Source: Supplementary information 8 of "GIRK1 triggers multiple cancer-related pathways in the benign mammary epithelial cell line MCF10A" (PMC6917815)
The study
The authors made stable lines overexpressing GIRK1 from two human mammary epithelial lines, benign MCF10A and malignant MCF7. They compared these with wild-type cells and eGFP-expressing controls in tests of gene expression, resting potential, movement, wound healing, adhesion and proliferation.

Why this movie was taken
It is one of six example movies of single-cell motility, one for each line (MCF10A or MCF7; wild type, eGFP control or GIRK1). The frames carry no label and the caption names no line. File order, if alphabetical, suggests MCF7 eGFP control cells, but this is unsure. It is a single panel of grey transmitted-light images (apparently phase contrast) of sparsely plated cells in culture. Coloured dots and lines appear to mark selected cells and their paths; colours seem only to tell tracks apart, not to report a fluorescent marker. The methods give 3 images per hour over 3 days; the movie has no printed clock or scale bar, so its exact time span is unsure.

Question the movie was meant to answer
How do individual cells of this line move over time, alone and in contact with neighbours?

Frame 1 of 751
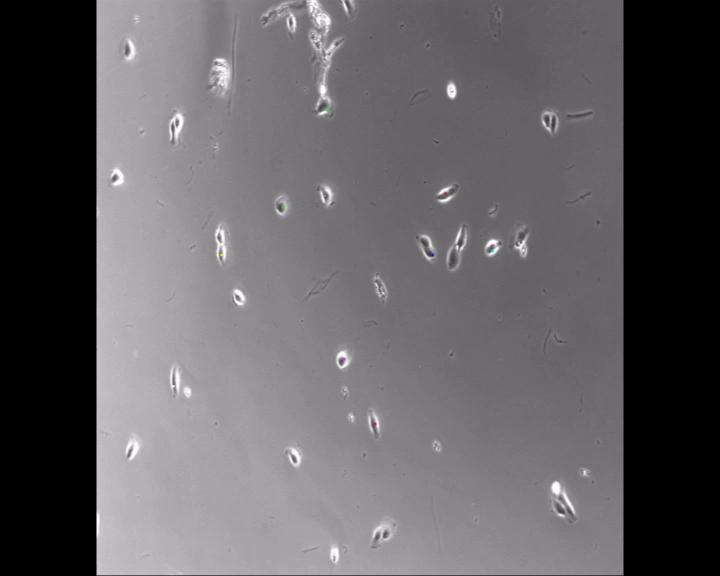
These human mammary epithelial cells have been plated so sparsely that each must crawl largely without the continuous sheet of neighbours it would have in a gland. A crawling cell pushes out an actin-driven front, grips the substrate through integrins and pulls in its rear with myosin, while cadherin junctions can hold it to any neighbour it meets. GIRK1 is a subunit of inwardly rectifying potassium channels, which help set resting potential. The study asks whether extra GIRK1 changes behaviours such as this motility. This example is possibly the MCF7 eGFP control, but the frame cannot confirm that, and the coloured dots only mark cells chosen for tracking.

At the start, most cells have attached but spread little: they are compact ovals or short spindles, thick enough to carry bright phase halos. A few rounder, very bright cells are probably loosely attached, entering division or dying. Several cells already sit in pairs, including two joined end to end near the tracked cells; these could be recent daughters or neighbours that met, and one frame cannot separate the two. Some elongated cells have a clear long axis, but direction and speed are not yet known. The granular, irregular clumps are probably dead cells or debris.

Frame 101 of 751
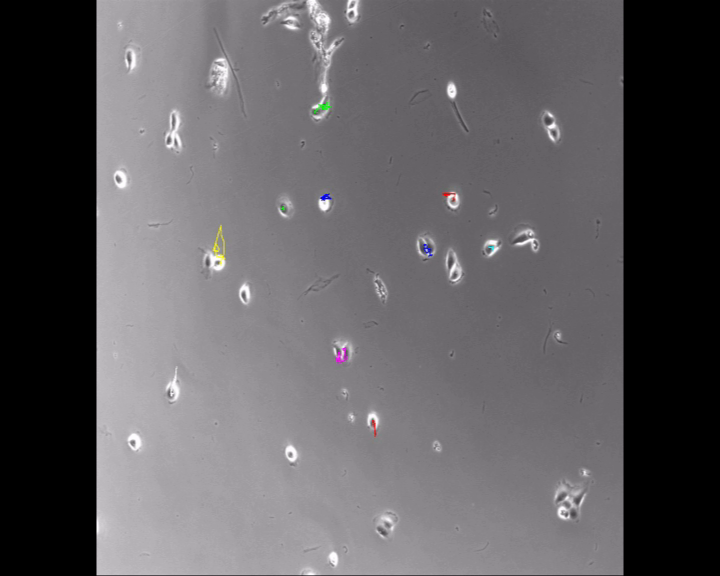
The cells are active but travel little: they protrude, pivot and change shape without holding one front long enough to go far. Most tracks are short tangles around their starting points. The tracked cell with the longest path moved off with its partner, then returned, so its path greatly exceeds its net displacement. A lone tracked spindle nearer the left edge ran up and back along one short axis; the thin line beside it is its own drawn track, not a cell tail. Such doubling back suggests that its front and rear exchanged roles.

Pairs hold together while rearranging. The two cells at the centre of the tracked group repeatedly swing between end-to-end and side-by-side positions, which suggests adhesions, probably cadherin-based, that resist separation but allow sliding.

Proliferation also creates contacts. One single tracked cell became compact and bright, then appeared as two cells that stayed together, most likely mitosis. This favours recent division as one origin of the pairs. A tracked spindle has just rounded up; it may be entering mitosis or only retracting.

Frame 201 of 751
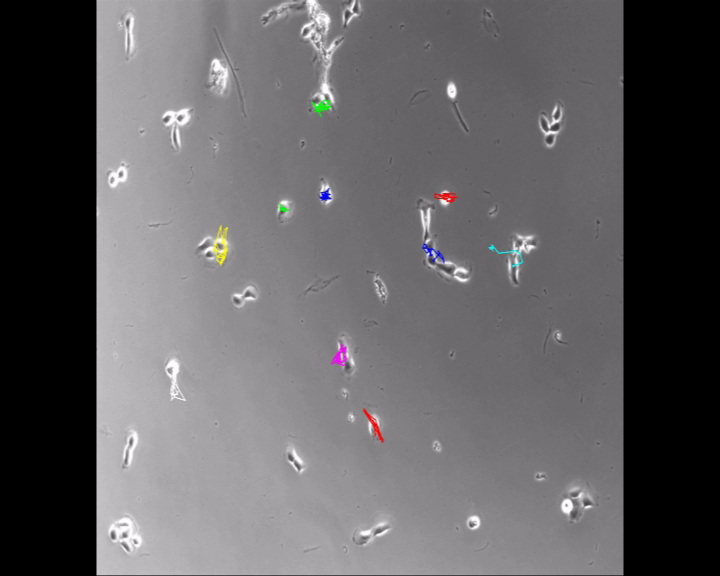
Division and short encounters are now building small groups from these scattered cells. Several single cells became compact and bright, then appeared as attached pairs, most likely by mitosis. In the pair near the edge to the right of the tracked cells, both members rounded together and four cells stood in their place at the next recorded time point, so both probably divided almost together, as recent sisters often do.

Contact also comes from movement. The untracked pair beside a tracked pair separated briefly into two single cells, then rejoined and linked with that tracked pair into a bending chain. So my earlier claim that this pair resists separation was too strong: its junctions, probably cadherin-based, can break and reform. Another tracked cell stayed put for most of the interval, then it and a neighbour closed the gap quickly and stayed joined.

Isolated cells still gain little distance. The tracked spindle that had rounded did not visibly divide; it shuttles along one axis, which suggests repeated polarity reversal, and the lone tracked cell nearer the left edge does much the same along its own short axis.

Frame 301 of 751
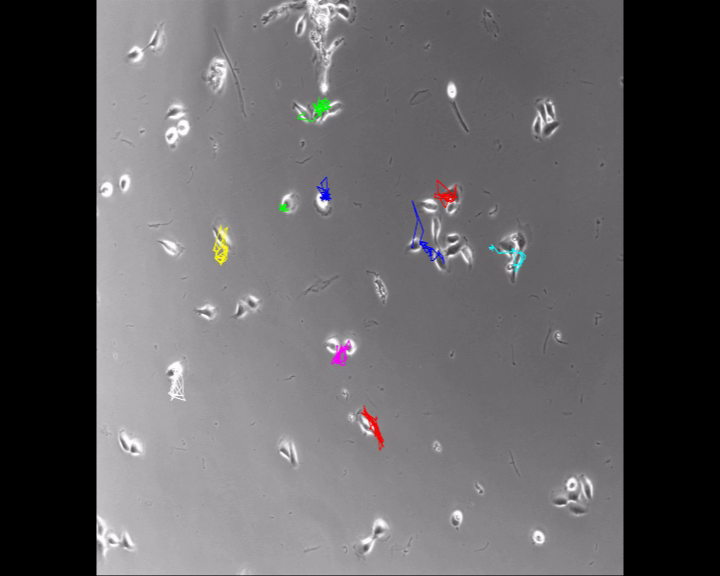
The small groups now loosen and exchange members, so contact between these cells is reversible and need not lead to a stable island. The bending chain at the centre broke apart, and a rounded bright cell in it was followed by two elongated cells joined by a thin strand. These are probably daughters, though stretched neighbours are possible. They hung free as a pair, then other cells closed in around them. Meanwhile, a pair beside the tracked cell just above moved over to the central group, and that tracked cell made a short excursion and came back.

Elsewhere, a tracked trio shed its companions, which now sit apart as single cells, and the large group near the lower left strung out toward the edge. The quartet near the right edge kept four members while repeatedly reshuffling. My earlier picture of groups simply building was therefore too one-sided: traction probably pulls weak junctions apart about as readily as encounters form them.

The shuttling spindle keeps its axis, and most tracks remain tangles with little net gain.

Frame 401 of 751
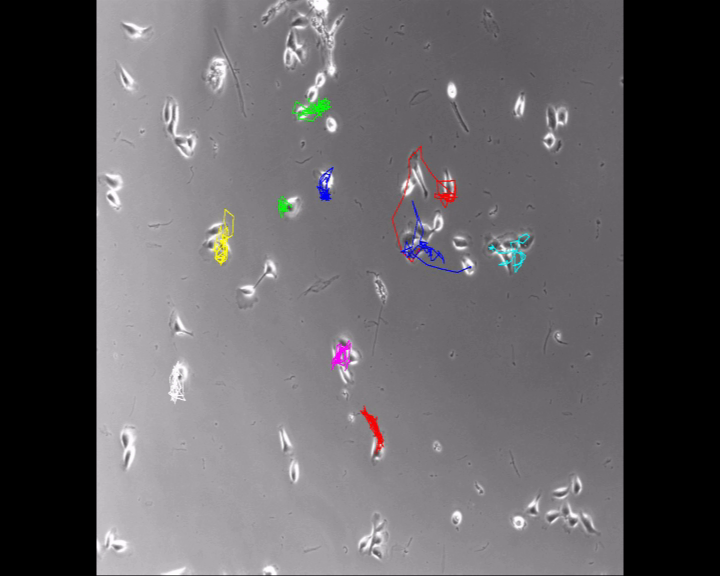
The groups now trade members, because single cells can break contact, travel alone and join another cluster. The tracked cell just above the central group left its neighbours abruptly, lingered alone, then ran down to the central cluster, at one point trailing a thin tail. One front probably stayed dominant long enough to carry it, so my remark that isolated cells gain little distance was too general. The cells it left behind, at its old place above the group, are untracked. The central tracked cell then moved to the group's far side, although a track could be misassigned in such crowding.

Other contacts loosen as well: the quartet near the right edge opened, leaving one spindle well apart. Below the left tracked group, two cells that had only just come together are joined by a long thin strand. They were separate shortly before, so a stretched contact explains this strand better than a late link between daughters.

Cell number still rises locally. The lower-right group, which held a round, probably mitotic cell, now has more members, although arrivals may contribute. The shuttling spindle keeps its axis.

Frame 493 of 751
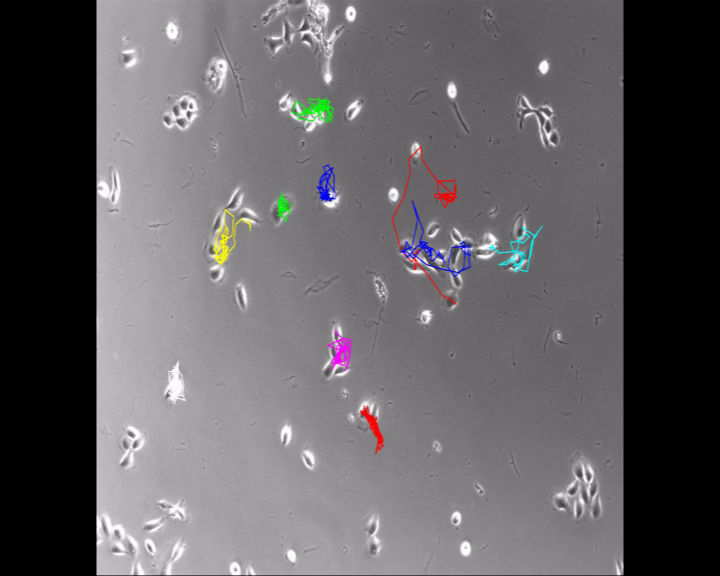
Growth is now outpacing dispersal in several places, because daughters stay in contact long enough to form larger clusters. Near the upper right edge, all four members of the quartet rounded up almost together, two of them touching as a two-lobed body, and about eight cells then regrouped as a branched chain. This is most likely near-synchronous mitosis. These four came from one pair that had itself divided in step 40 recorded intervals earlier, so they have kept roughly common time through a whole cycle. A small chain near the upper left became a compact rosette of about seven, and a pair at the left edge is now four, although arrivals may contribute. Several isolated, bright round cells may also be entering division.

Contact does not fix a cluster's shape. The lower-right group drew in from a scattered line, probably by contraction and stronger adhesion, while the central group stretched toward its tracked neighbours on the right. A tracked cell left its lower side late and quickly, again switching from local wandering to directed travel. The pair joined by a thin strand soon separated. A cell from a small group below climbed to the shuttling spindle and now shares its axis, so two cells move there.

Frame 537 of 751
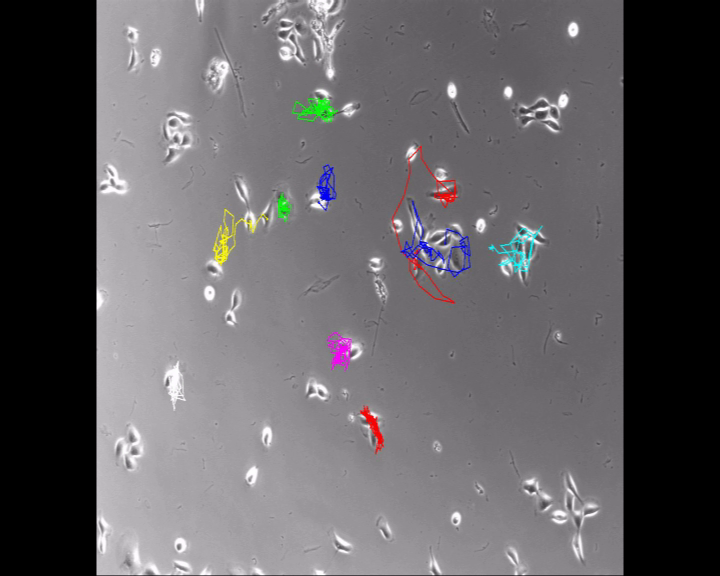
The clusters now open out and re-partition, so their junctions look too changeable to lock in a shape. The compact lower-right group has stretched into a branching chain, with a few cells pulled clear, and the upper-left rosette has loosened. Stronger adhesion, which I proposed for the lower-right group, was at best temporary; changing traction fits better.

The central group briefly joined the tracked cells on its right through a bridge that included a rounded cell. The bridge then broke, leaving two separate clusters. Below the centre, a member of the tracked cell's small group rounded and came free, and a second companion has now left to join it, so that group has split into two pairs or nearly so. The tracked cell that had left the central group's lower side curved back to it, so directed travel gave little lasting displacement. On the left, another tracked cell moved steadily away from its old position, among neighbours that now form a loose chain.

Division continues alongside this: a lone cell below that left group rounded up and was followed by a joined pair, most likely daughters.

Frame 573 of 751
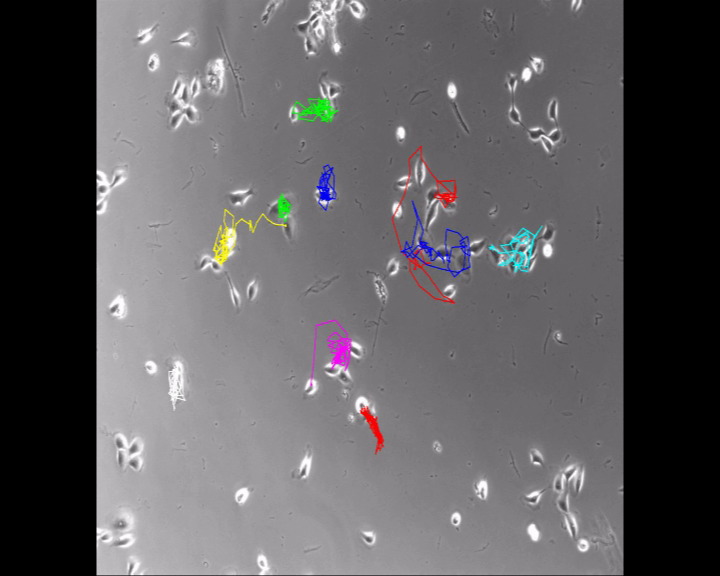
Traction now moves cells from one group to another, by stretching them across gaps before old contacts give way. Several cells of the central group lengthened into slender spindles reaching the untracked cells above, where a tracked cell used to live; their rears then pulled free and they gathered there. Others left the lower side or reached toward the tracked trio, leaving the central group sparse. Such stretching suggests that the front gripped firmly while the rear was still held by substrate or neighbours. Near the upper right edge, the compact cluster likewise uncoiled into an open chain, partly linked by thin strands.

Partners also swap. The pair that had broken away below the centre came back to the tracked cell's group; that cell then left quickly to the side, while the returning cells stayed near its former neighbour. Contact may have prompted its departure, but chance is possible. The tracked cell migrating on the left now lies against another tracked cell.

Of the two cells now on the shuttling spindle's axis, one has rounded at an end of the path, perhaps before reversing or dividing.

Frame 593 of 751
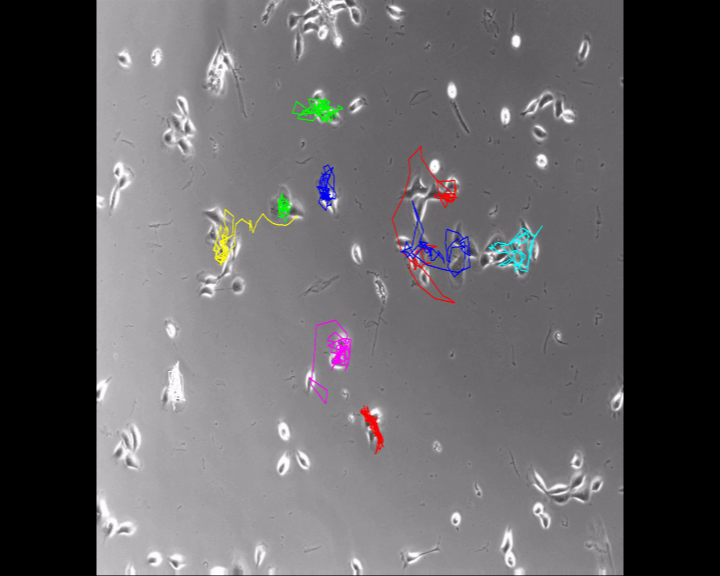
Links between groups form and fail over the same interval, so exchange continues without settling into stable islands. Below the centre, other cells came alongside the tracked cell that had left to one side, stayed in contact for a while, then withdrew and left it alone and slender. This renewed contact weakens my suggestion that contact drove it away. The central group again reaches the tracked trio through a bridging cell drawn to a point, while a cell in the untracked upper cluster spreads flat with several arms, probably pulling in competing directions. The left tracked group gains a chain of cells below it, one held by a thin strand; the upper-right chain has shortened as single cells scatter nearby.

Division still feeds the exchange. A bright round cell below the lower-right group became a joined pair, most likely by mitosis. Two lone cells between the shuttling spindle and the left-edge quartet became three, but this could be the arrival of a loosely attached round cell rather than a division. Both cells on the shuttling axis are again close together, and neither has clearly divided.

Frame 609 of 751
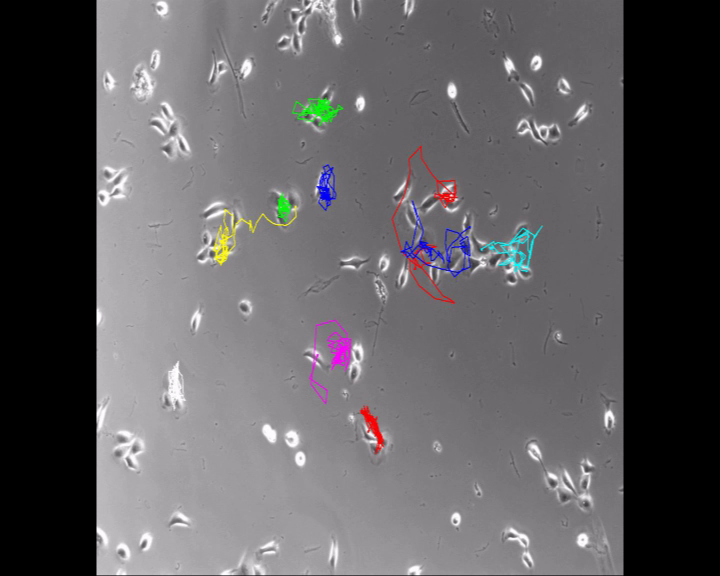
Proliferation and traction keep pulling this population both ways. The three single cells between the lower-left quartet and the shuttling spindle all rounded up together, and one has since become two-lobed, probably in cytokinesis. This looks like near-synchronous mitosis, although their kinship is unknown; the other two have not visibly divided.

The bridge from the central group to the tracked trio has lasted this time and now includes several angular cells, as expected if they share tension across a chain. Above it, the flat, many-armed cell gave way to slimmer cells, one lying apart, so its competing pulls probably resolved. On the left, the cell held by a strand came free and rounded, while its companions drew in toward the tracked cell. In the lower-right group, a teardrop cell now trails a long tail to its neighbours.

The tracked cell below the centre turned back and points toward its former neighbour, further weakening the idea that contact repelled it.

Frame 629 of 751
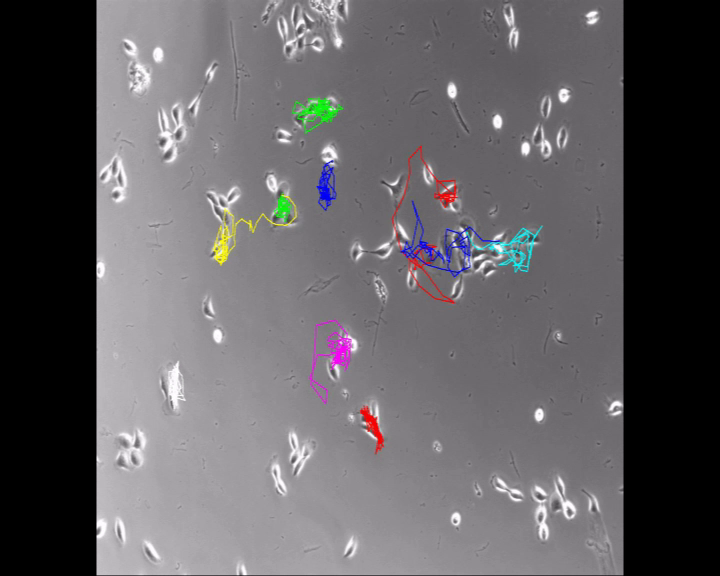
Rounding in the three lower-left cells led to proliferation: they gave way to a tight cluster that then opened into two short chains of about five cells. At least two of the three therefore probably divided, supporting near-synchronous mitosis.

Central cells meanwhile use the bridge as a route. The gap to the tracked trio fills with cells, and a tracked central cell moves into the trio while a trio track extends toward the central group, so members mix rather than only touch. On the other flank, a pair of cells that had been separate links to the central group, stretched along thin strands, probably carrying tension.

Below the centre, the tracked cell rejoined its old neighbours, further evidence against lasting repulsion. On the left, the tracked migrant curls partway around its tracked partner, suggesting that adhesion redirects its movement. The upper-right cells briefly gathered, one held by a strand, then scattered quickly; the former teardrop region of the lower-right group now has a pair set apart.

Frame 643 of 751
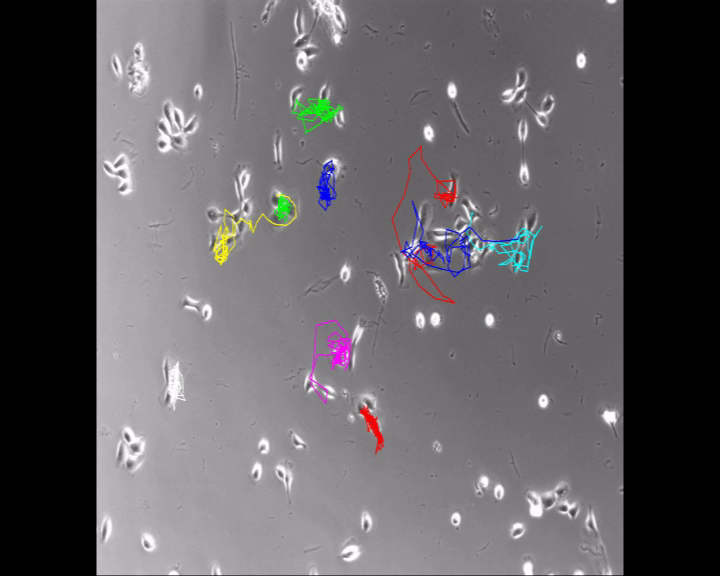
Dispersal dominates this interval: cells leave the groups, and many then lose their spread shape. Two slender cells on the central group's lower side rounded up first; three bright round cells now lie clear below, the third probably a spindle that hung beneath the bridge. A cell of the untracked upper cluster also rounded and moved off. Rounding may mean mitosis or weakened adhesion; none of these has visibly divided.

The stretched pair on the central group's left flank parted, and its outer cell rounded and drifted away. The bridge itself persists, and the tracked trio cell reaches deeper into the central side, so mixing continues.

Elsewhere, the lower-left chains scattered into mostly single cells, about six in all, so probably all three of the earlier rounded cells divided. Upper-right cells first joined into a chain, whose end pair then drew apart along a long strand. Here stretching of a contact is the likelier origin, although they could still be late-linked daughters. Against this trend, two lone cells on the left met and joined, and the upper-left rosette tightened.

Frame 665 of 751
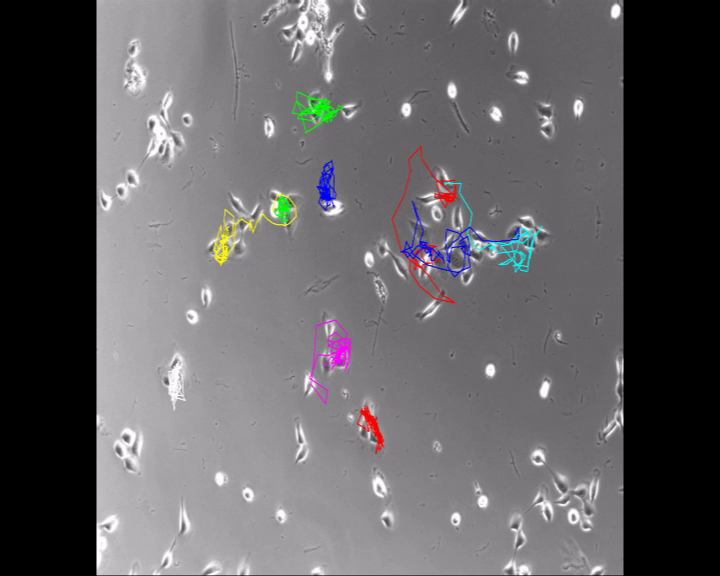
The cells keep mixing by travelling through groups, not only by touching. The tracked trio member that had crossed the bridge climbed quickly to the untracked upper cells, then lingered in the cluster forming there. It has thus contacted the trio, the central group and this upper cluster, while slender cells still bridge the central group and trio. On the trio's far side, two joined cells came down and packed against it; they may be the upper-right pair previously drawn out along a strand.

Dispersal was only partial. Of the rounded cells below the centre, at least one seems to have lengthened again without visibly dividing, which fits temporary loss of adhesion; another stays bright and round. The two left cells that had joined are apart again.

Elsewhere the rosette loosens and reaches toward the left-edge cells, now strung out in a line. The lower-right group extends into a long, branching chain with more members, by arrivals, division or both. The shuttling spindle keeps its axis.

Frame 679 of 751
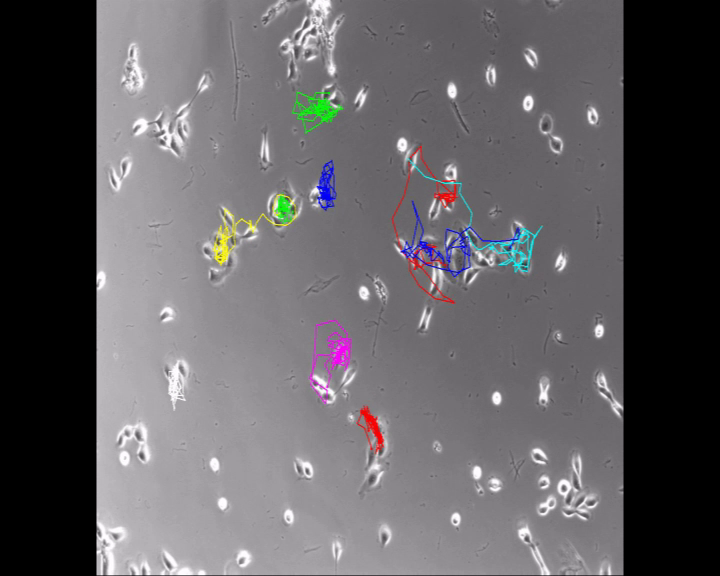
The cells still switch between joining and leaving, and the tracked traveller shows that no contact so far has captured it for good. After visiting the trio, the central group and the upper cluster, it crossed that cluster and pulled out on the far side, where it is now slender next to a bright round cell. The cluster thinned as it left. Its front probably stayed dominant while weak junctions behind gave way, though crowding leaves its identity open to a tracking error.

The bridge between the central group and the trio remains packed with cells, so exchange and a durable link coexist. On the trio's far side, however, the recently arrived cells peeled away.

Tension shows at the rosette, which opened and holds an outlying cell by a long strand. The lower-right chain broke into a tight cluster and a cell with a long tail. In that cluster, closely paired and round cells suggest division, but none is resolved. Below the centre, the tracked cell ran down again, this time with companions alongside, and a further neighbour from below now touches the lower end of the shuttling spindle's axis.

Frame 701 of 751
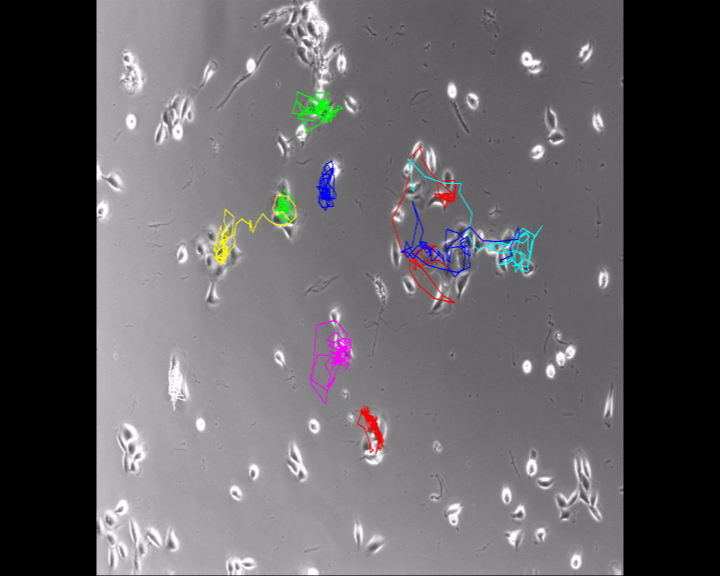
The cells again switch between stretched and rounded states, and the change can be fast. Well to the right of the shuttling spindle, one bright rounded body drew out into two slender cells joined end to end, most likely daughters of a division; at the next recorded time point two separate round cells had taken their place. With two nearby round cells there are now four, three of them close together. The renewed rounding came too soon for another mitosis, so brief loss of adhesion fits better. The fourth cell may have come from the pair near the right edge.

The tracked traveller turned back from the far side of the upper cluster toward the central group, so its exit gave little lasting displacement. A loose arc of cells now lies between those groups, while the bridge to the trio persists.

Tension was released at the rosette, where the outlying cell came free and the others drew together, lengthening side by side. The shuttling spindle's neighbours pulled in against its lower end. The tight lower-right cluster opened, then regathered as a branching chain of slender cells.

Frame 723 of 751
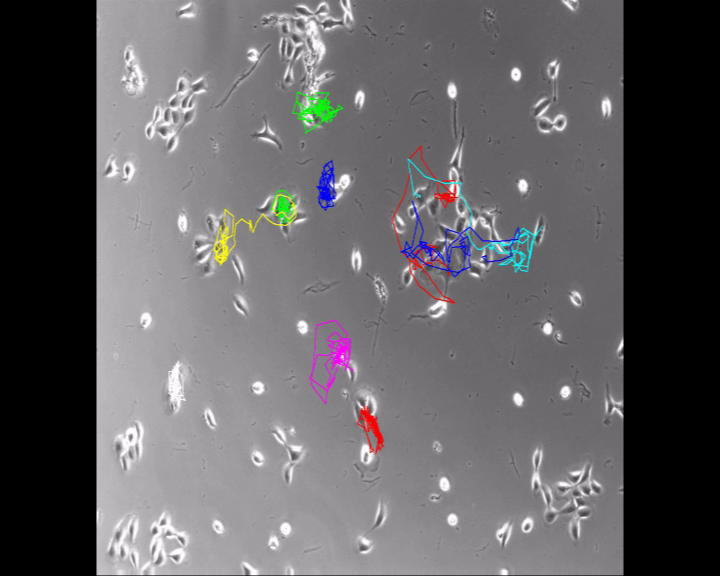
The loose arc between the central group and the upper cluster has filled in, and a nearly continuous network now joins that cluster, the central group and the trio. A slender cell in it stretches up from the upper cluster to the end of a thin fibre. A round cell beside that fibre moved down it earlier and may be the one that joined, using the fibre as a guide. The connection does not stop exchange: the tracked central cell that entered the trio is heading back, while the traveller lingers between the upper and central groups.

Rounding looks reversible again. Among the four round cells on the right, two lengthened end to end and then rounded and parted, with no clear gain in number, so loss of adhesion fits better than mitosis. The rosette, by contrast, has opened into about ten cells, by arrival of nearby singles, division or both.

Elsewhere, two spindles left the left tracked group, and the lower-right cells regathered. The cells beside the shuttling spindle's path now sit at its opposite ends.

